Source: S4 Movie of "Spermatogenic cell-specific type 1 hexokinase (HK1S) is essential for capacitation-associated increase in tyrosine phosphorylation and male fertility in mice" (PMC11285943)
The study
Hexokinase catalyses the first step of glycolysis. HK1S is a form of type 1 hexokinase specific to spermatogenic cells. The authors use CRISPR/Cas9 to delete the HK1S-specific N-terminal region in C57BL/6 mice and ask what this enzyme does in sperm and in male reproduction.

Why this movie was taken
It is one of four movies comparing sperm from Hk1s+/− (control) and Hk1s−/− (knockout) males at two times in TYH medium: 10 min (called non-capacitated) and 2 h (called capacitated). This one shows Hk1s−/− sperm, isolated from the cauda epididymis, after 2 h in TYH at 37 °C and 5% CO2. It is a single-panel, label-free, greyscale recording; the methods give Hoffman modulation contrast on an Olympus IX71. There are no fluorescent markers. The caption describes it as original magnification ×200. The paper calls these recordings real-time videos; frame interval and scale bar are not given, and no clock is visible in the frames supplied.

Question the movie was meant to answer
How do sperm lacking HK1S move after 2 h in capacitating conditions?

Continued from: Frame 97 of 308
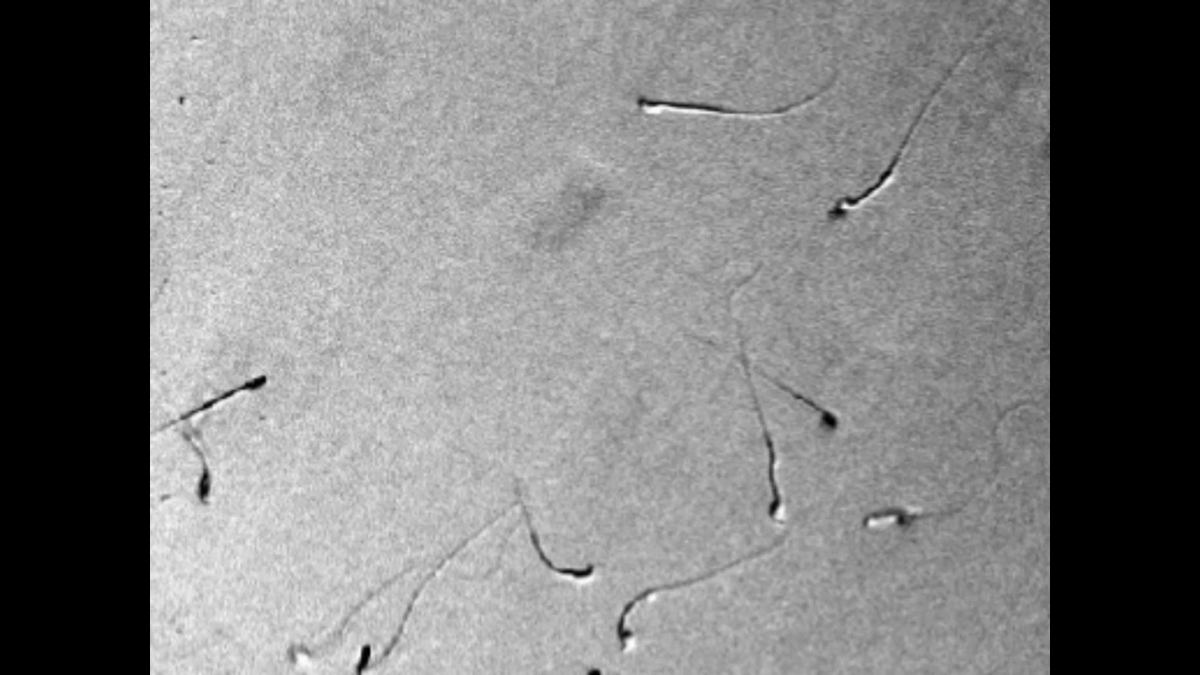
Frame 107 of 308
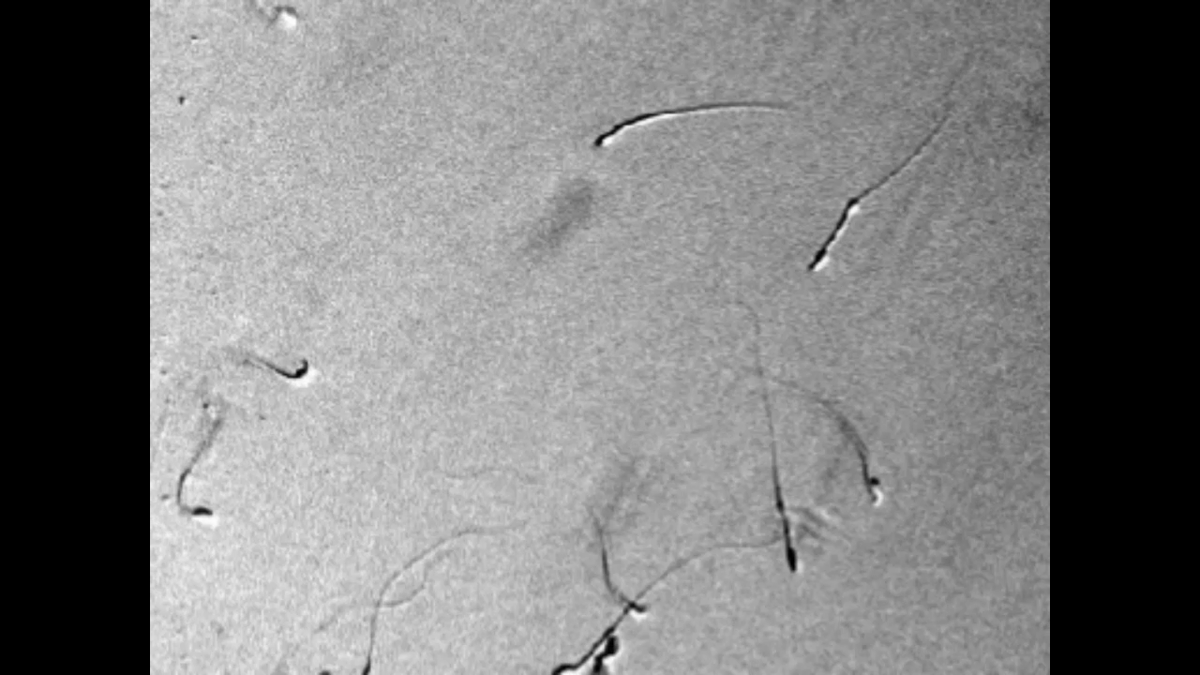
The knockout flagella keep producing deep bends without locking into them. The uppermost sperm bends sharply at its neck, then arches toward the opposite side and relaxes into a broad arc. The upper-right sperm hooks one way, then the other, before nearly straightening. Both gain about a quarter of a tail length, so dynein still switches sides and the stroke still yields thrust. This is not a persistently one-sided beat in the camera's view. Rolling, which in other mouse sperm accompanies the beat even in hyperactivated cells (PMC4354980), could also swap the apparent side, so it does not exclude hyperactivation.

Cells differ: the straight-tailed central sperm advances a similar distance, perhaps because it beats mainly across the focal plane. The sperm that came in from the right edge defocuses into a blurred shape, probably as it swims out of that plane.

The two left-edge sperm separate after their tails overlapped, and the J-bent sperm's head crosses the lower-right sperm's tail, where a compactly bent newcomer also meets that cell. Nothing shows attachment. Long holds between poses still prevent measuring speed or beat frequency.

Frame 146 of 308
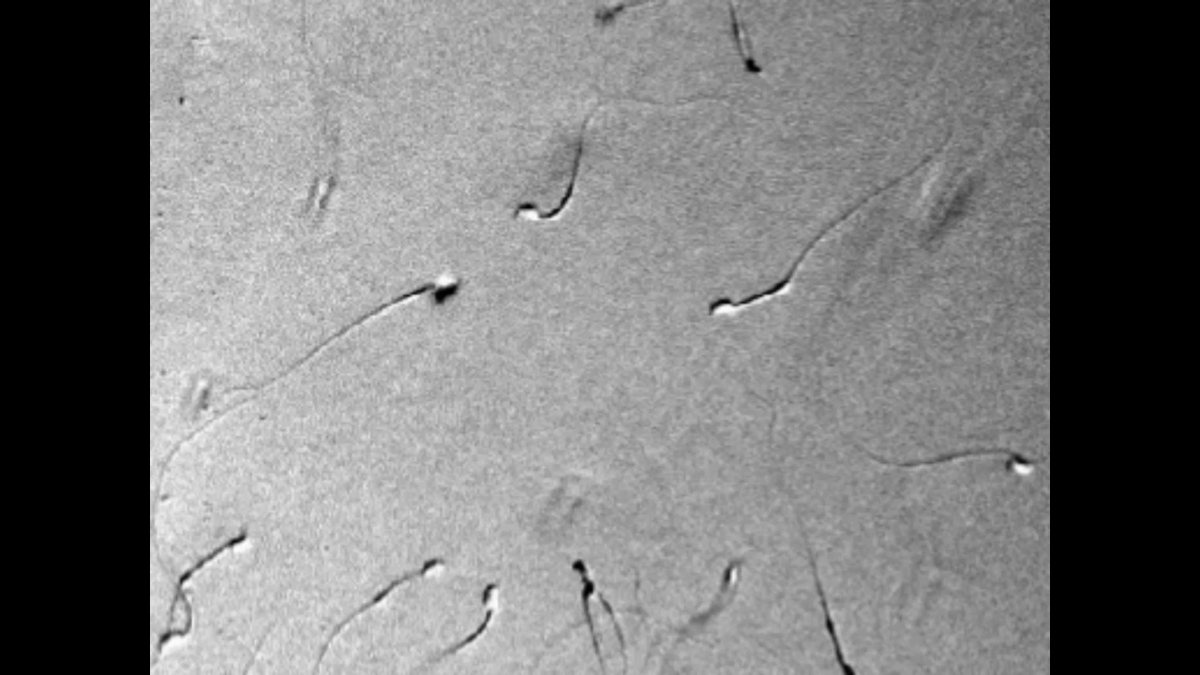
Most of the knockout sperm that can be followed keep swimming progressively, so dynein still has enough ATP to reverse bends through several new poses. The left sperm curls its neck to one side in most poses but arcs the other way in several, and gains about two-thirds of a tail length. That bias could reflect calcium-biased dynein activity, as in hyperactivation, or simply the moments sampled. The uppermost and upper-right sperm hook, relax and re-bend, each advancing by nearly half a tail. The nearly straight-tailed central sperm descends steadily until its head reaches the field edge.

Several other sperm enter from below, heading upward against that descent, so they are probably self-propelled. Two meet at the lower left, where contact cannot be told from crossing. One incoming head trails two strands that splay apart, behind two dark bodies set one behind the other, so two joined cells are likelier than a doubled image. A defocused sperm enters from the top edge and swims down by about half a tail, its doubled outline showing that it lies out of the focal plane. A central smear never moves, and its stillness is no evidence of energy failure. Speed and hyperactivated fraction remain unmeasured.

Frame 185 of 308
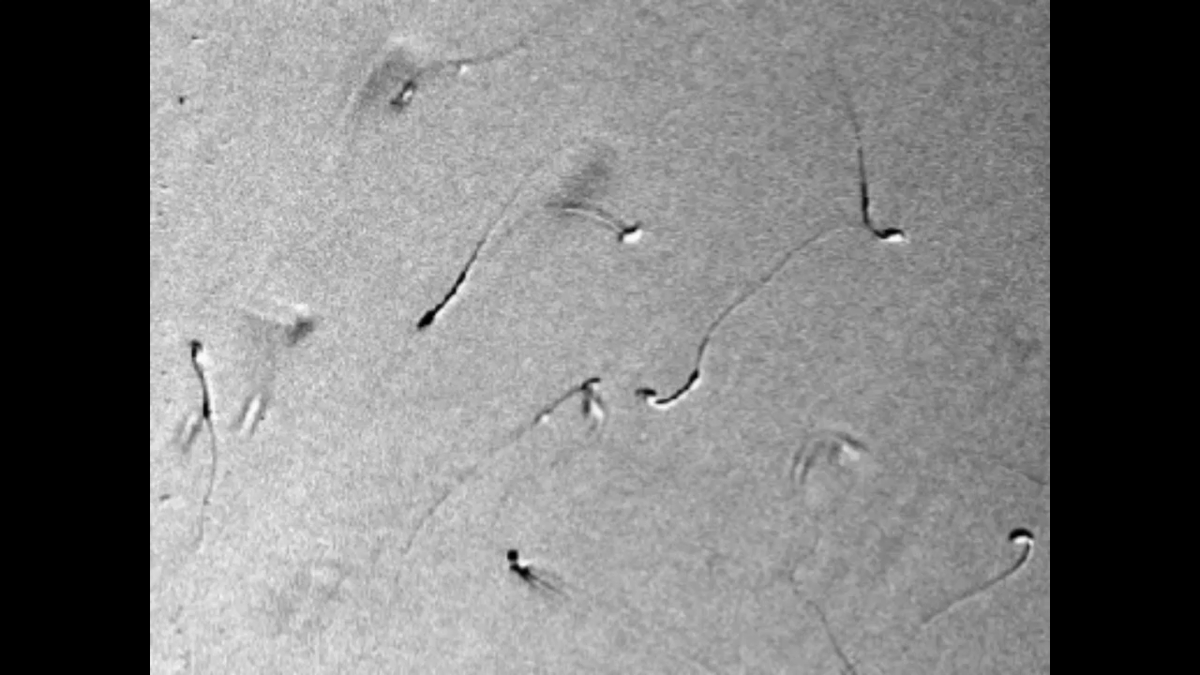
The knockout sperm still turn ATP into thrust, and most keep steady headings while gaining about half to nearly a full tail length. The sperm entering from the top flips its neck bend from side to side, as expected if dynein activity alternates across the axoneme. The central-right sperm does the same with deeper bends: its neck curls one way at frame 149 and the other at 152, and swings over again between 167 and 172 and between 181 and 185, while the cell advances about half a tail. Such large bends on a steady path do not decide the swimming mode. Alternating dynein activity explains them, but hyperactivated mouse sperm that roll can also show extreme bends along a nearly straight average path (PMC4354980).

The long-tailed left sperm meets an oncoming cell, crosses it and swims on, and the lower-left pair also separates, both arguing against lasting adhesion. Two sperm rising from below now converge, unresolved. The double-stranded sperm turns its head sharply but gains only about a quarter of a tail; two joined cells pushing in different directions could explain that.

The defocused sperm that came in from the top keeps descending toward the left edge, trailing its tail, so it too is motile.

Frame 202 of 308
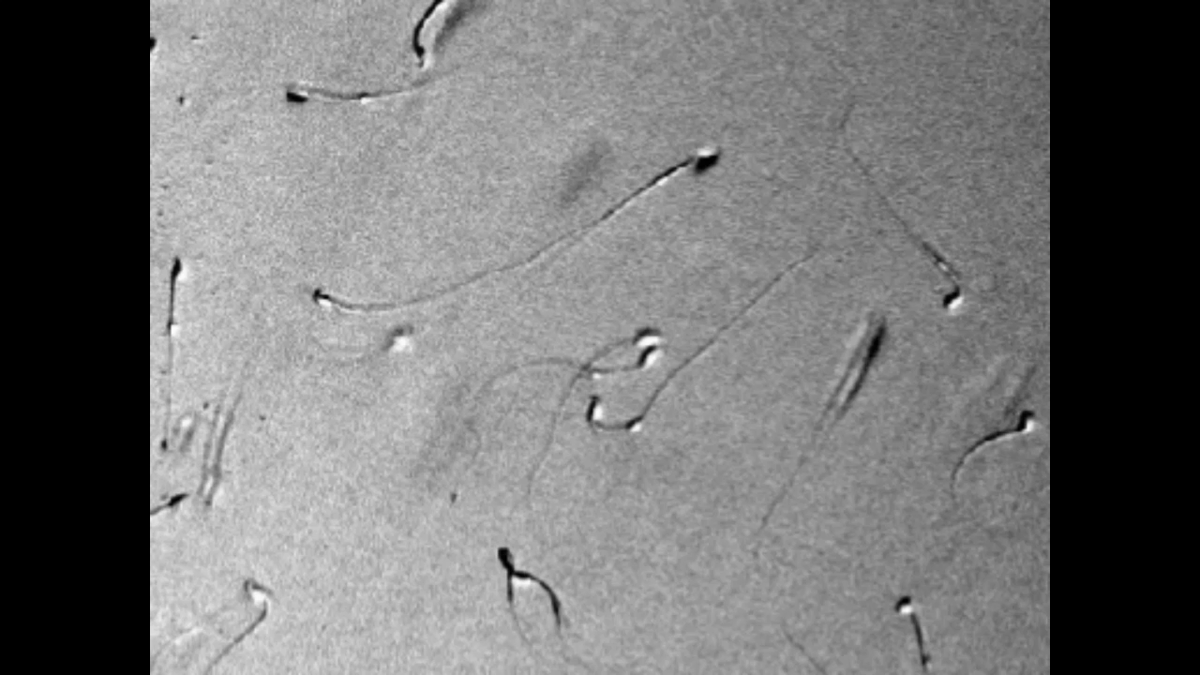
The knockout flagella still bend to either side and push the cells on, so dynein keeps its ATP supply. The lower right-hand sperm gains about half a tail length while its neck changes curvature. The central-right sperm straightens its neck, curls it deeply one way by frame 199, then hooks it the other way by 202, all with modest headway. Its stroke is large but reversible, so hyperactivation is possible but unproven, and rolling could also swap the apparent side.

The two central sperm with overlapping tails pull apart on opposite headings. The converging pair first draws apart: by frame 194 the heads lie about a fifth of a tail from each other, the trailing one almost touching the central-right cell. They then come side by side at 199–202. That earlier separation argues against firm adhesion between them.

The double-stranded sperm opens into two separately curved tails while its head stays put. With sharp single tails nearby, this favours two joined flagella working against each other, or a tethered head, over image doubling. Near the top, a sperm that was partly blurred is now sharp as it swims toward the left, whereas the central smear never moves and is probably not a swimming cell.

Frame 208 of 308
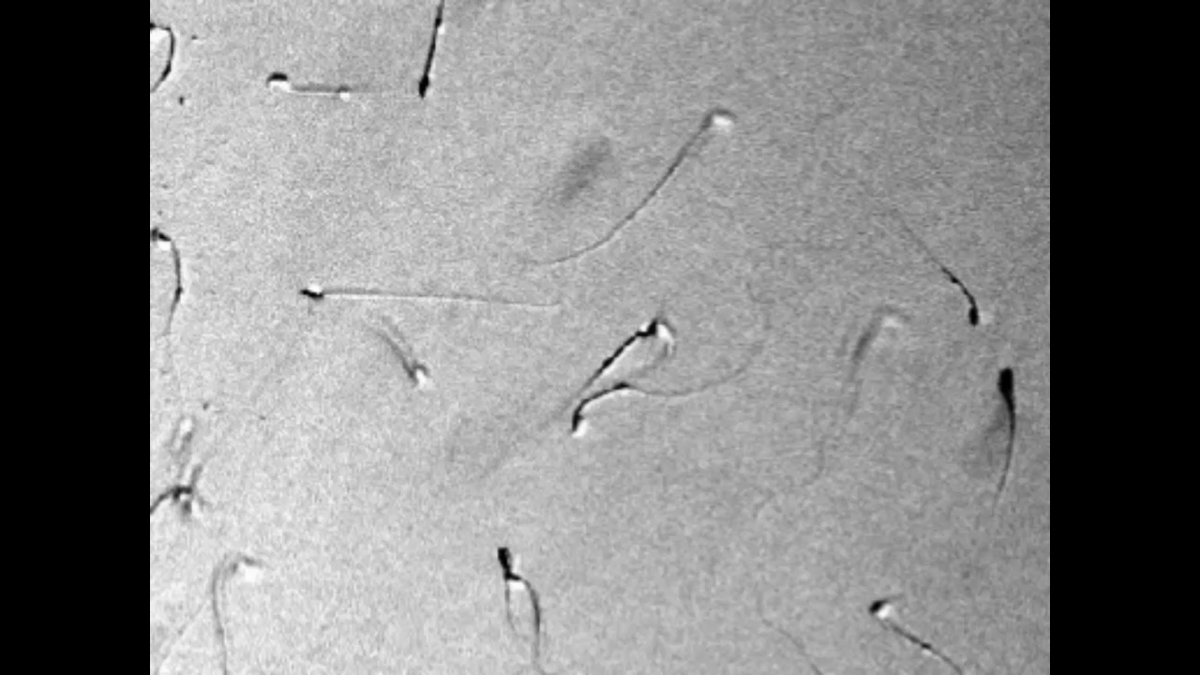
The knockout flagella remain powered, with new bends and headway appearing together after five held images. The central-right sperm opens its deep neck curl into a shallow S and gains a little ground. That matches its earlier bend-and-relax behaviour, so dynein resets between strokes, but it cannot separate calcium-biased hyperactivation from rolling. The right-edge sperm reorients from a sideways, curved pose to pointing upward with a nearly straight tail, probably a large head swing within its beat or a turn.

The top sperm straightens and moves down, while the two opposed central cells pull their tails clear of each other, confirming that they were separate swimmers.

The rising pair advances only slightly, its heads again side by side as the tails swing closer together. The cells could be touching, but their heads were well apart a few poses ago, so parallel swimming remains at least as likely as adhesion. The two-tailed sperm brings one strand inward while its head hardly moves, so its flagella are active but give no visible headway, fitting joined cells pushing against each other or a tethered head rather than energy failure.

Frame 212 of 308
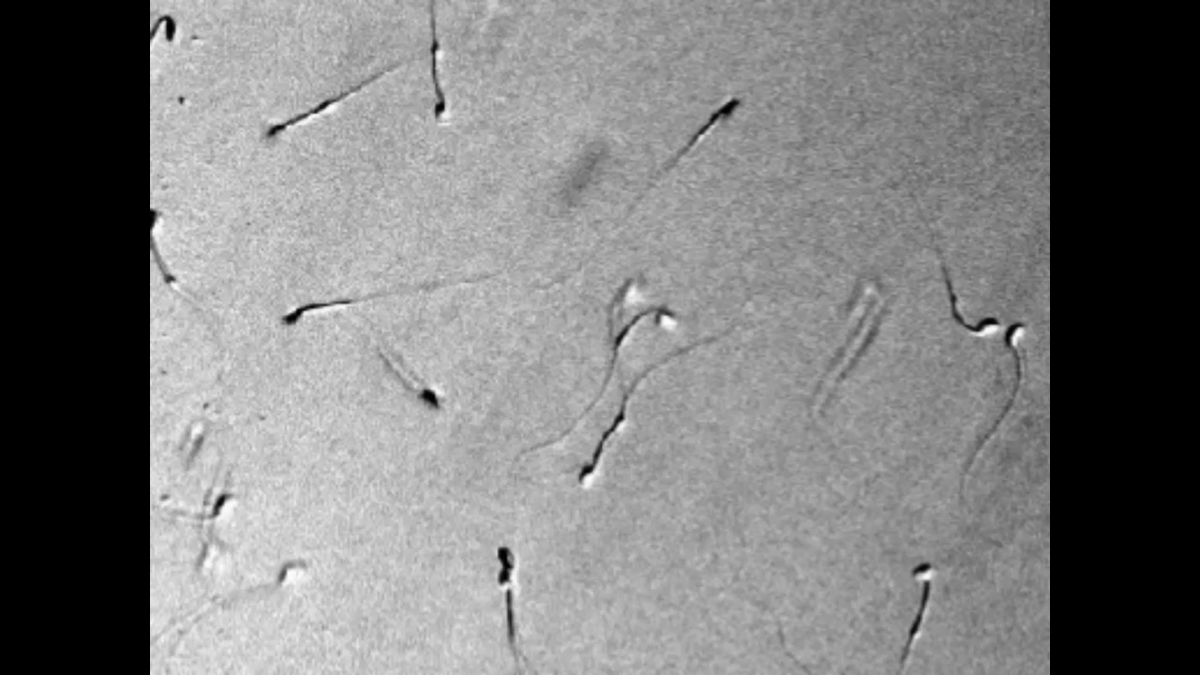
The knockout flagella remain powered: after another held pose, bends clear in some cells and form in others while most heads gain up to about a fifth of a tail length. The downward-heading central sperm opens its S-bend and advances, whereas the long-tailed left sperm goes from straight to bent behind its head. The upper-central sperm clears a broad arc with little headway. Such opposite phases fit independent dynein cycles, and the bends that clear show they are not locked in rigor.

The rising pair's heads, side by side in the last two poses, have separated again, one blurring as if leaving the focal plane. That favours parallel swimming over adhesion. At the right, two oncoming sperm bend their necks sharply with heads nearly touching; one pose cannot distinguish contact, a turn or a large stroke, hyperactivated or not.

The two-tailed sperm's strands now nearly coincide while its head stays put, so the tails are active without visible headway, still fitting joined or tethered cells.

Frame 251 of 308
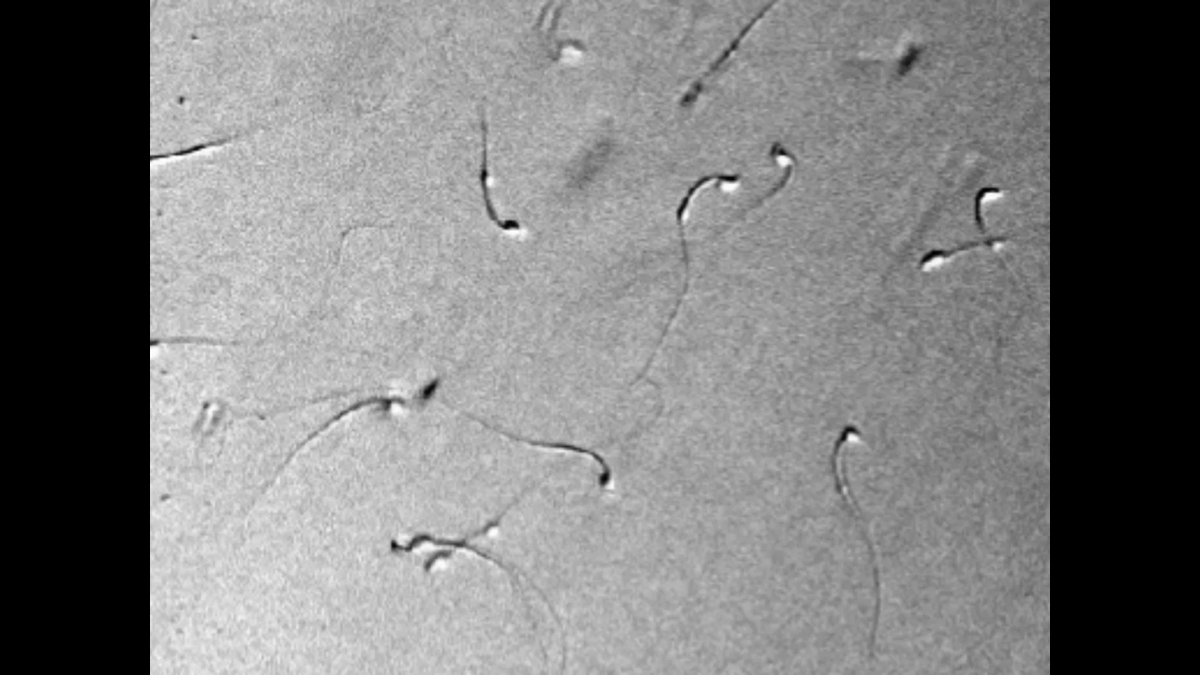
The knockout flagella keep delivering thrust, now visibly even in the two-tailed sperm. After a small shift it swings leftward and gains nearly half a visible tail length, its two tails still distinct. Its earlier standstill was therefore a pause rather than a permanent tether, and two joined cells now fit better; head-to-head duos and trios of swimming mouse sperm are known (PMC4354980). The downward-heading central sperm reaches it and their heads and tails overlap, so sticking or crossing there is unresolved.

Bending differs between progressive cells. The top sperm hooks one way, straightens, then hooks the other, as alternating dynein activity would produce. The lower-right sperm repeatedly hooks toward one side and straightens, yet gains over half a tail length. Calcium-biased bending is possible, and its steady path does not exclude hyperactivation, because rolling can straighten the path of an asymmetric beat. Sparse poses may also hide opposite bends.

The right-hand oncoming pair crosses, weakening the contact reading, though another close encounter follows. The central rising pair advances together with separate heads and different bends, favouring parallel swimming over head-to-head adhesion.

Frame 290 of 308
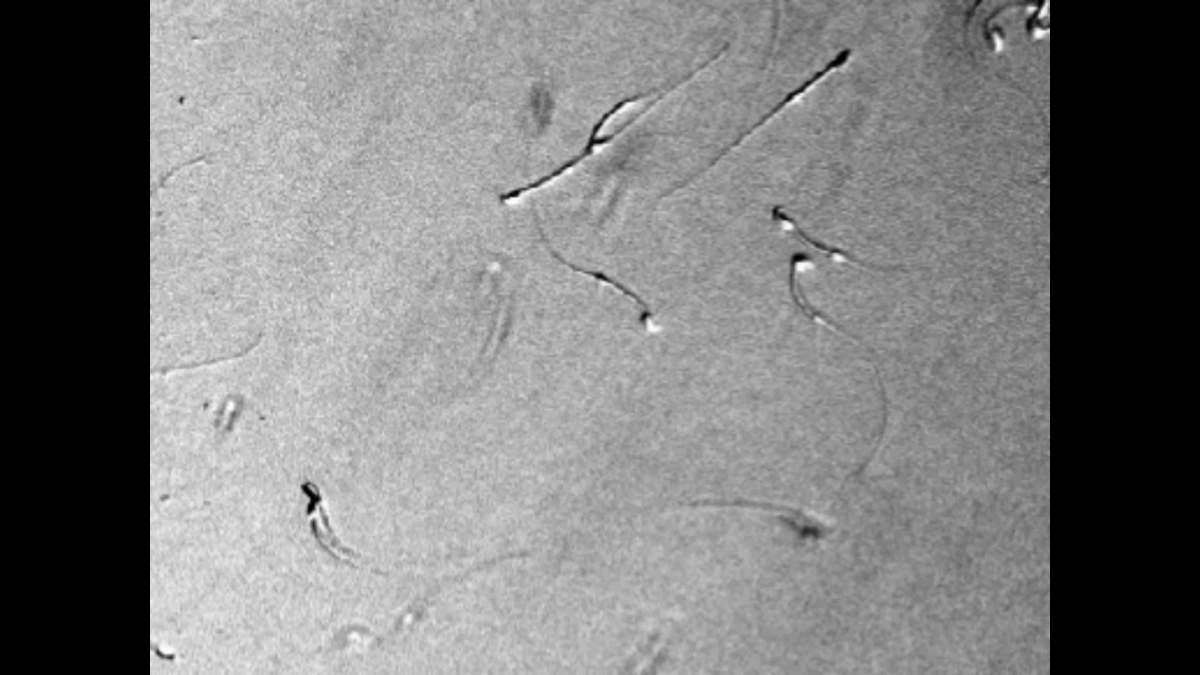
The knockout flagella still turn ATP into reversible bends and thrust. The downward-heading upper sperm flips its neck from one side to the other and gains most of a visible tail length. The lower-right sperm gains about as much. Its hook, seen only toward one side until frame 251, now turns to the opposite side at 256 and again later, straightening in between. Its beat is therefore not fixed to one side in view, although rolling could also swap the apparent side, so hyperactivation is neither shown nor excluded.

The downward-heading sperm leaves the two-tailed one, favouring crossing over sticking there; the two-tailed sperm swims on with doubled strands near its head, still fitting joined cells. The rising pair also separates, supporting parallel swimming. Near the top, however, a trailing head keeps nearly the same place on the leader's flagellum while both advance, so attachment or close following is possible. The lower-right sperm's head now nearly meets its neighbour's, unresolved.

Small spots lie about a quarter of a cell length behind the tips of several heads, where the midpiece meets the principal piece. They probably mark that junction or a cytoplasmic droplet retained there, rather than extra heads.

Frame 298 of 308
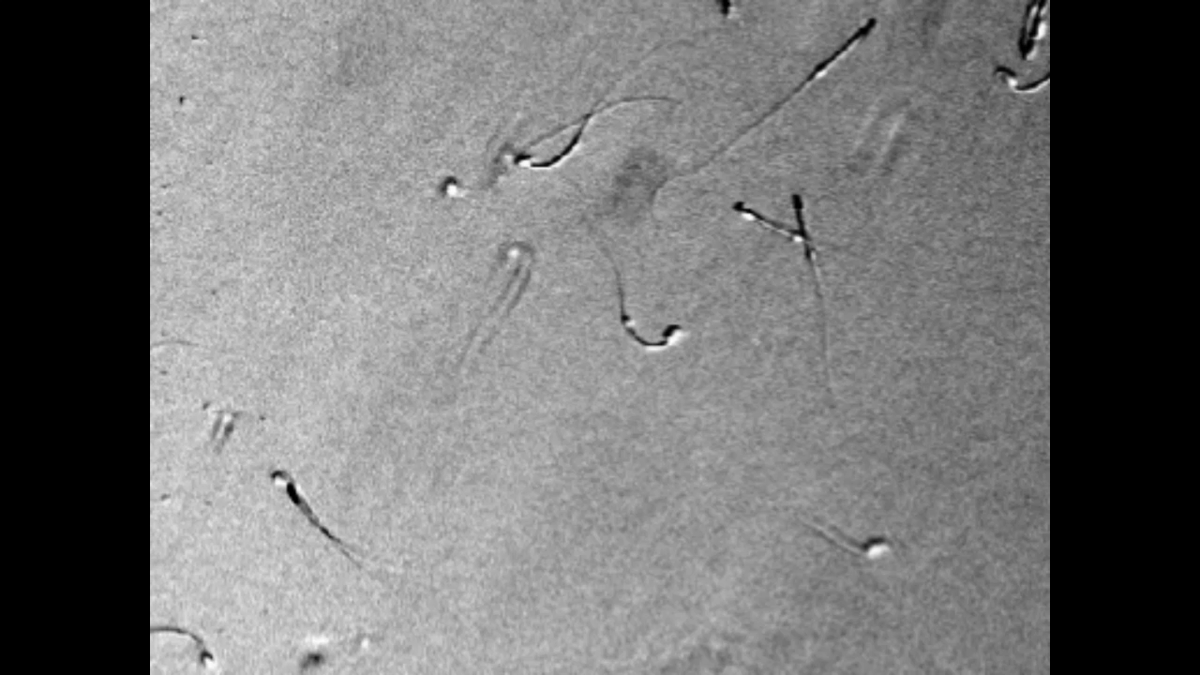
The knockout flagella still produce reversible bends and thrust, but bending and headway are not tightly coupled across cells. The downward-heading sperm straightens, then hooks its neck deeply while gaining little ground. That could be a hyperactivated-like stroke, but the preceding straightening shows only that the bend is not fixed. The upper-right sperm bends its neck, restraightens and keeps its heading, gaining roughly a fifth of its visible tail.

The lower-right sperm resolves its near-contact: while its neighbour arches its neck and then straightens, the two heads draw apart and its own head crosses the neighbour's tail. This favours passing over head-to-head adhesion. Near the top, the trailing head now lies closer to the leader's, which weakens fixed attachment, although bending of the leader's blurred midpiece out of focus could also shorten the gap.

The two-tailed sperm splays its strands, closes them and moves slightly forward, still fitting joined cells whose separate axonemes bend independently. The blurred sperm at the lower right advances with its head becoming sharper, so its earlier blur reflected swimming depth.

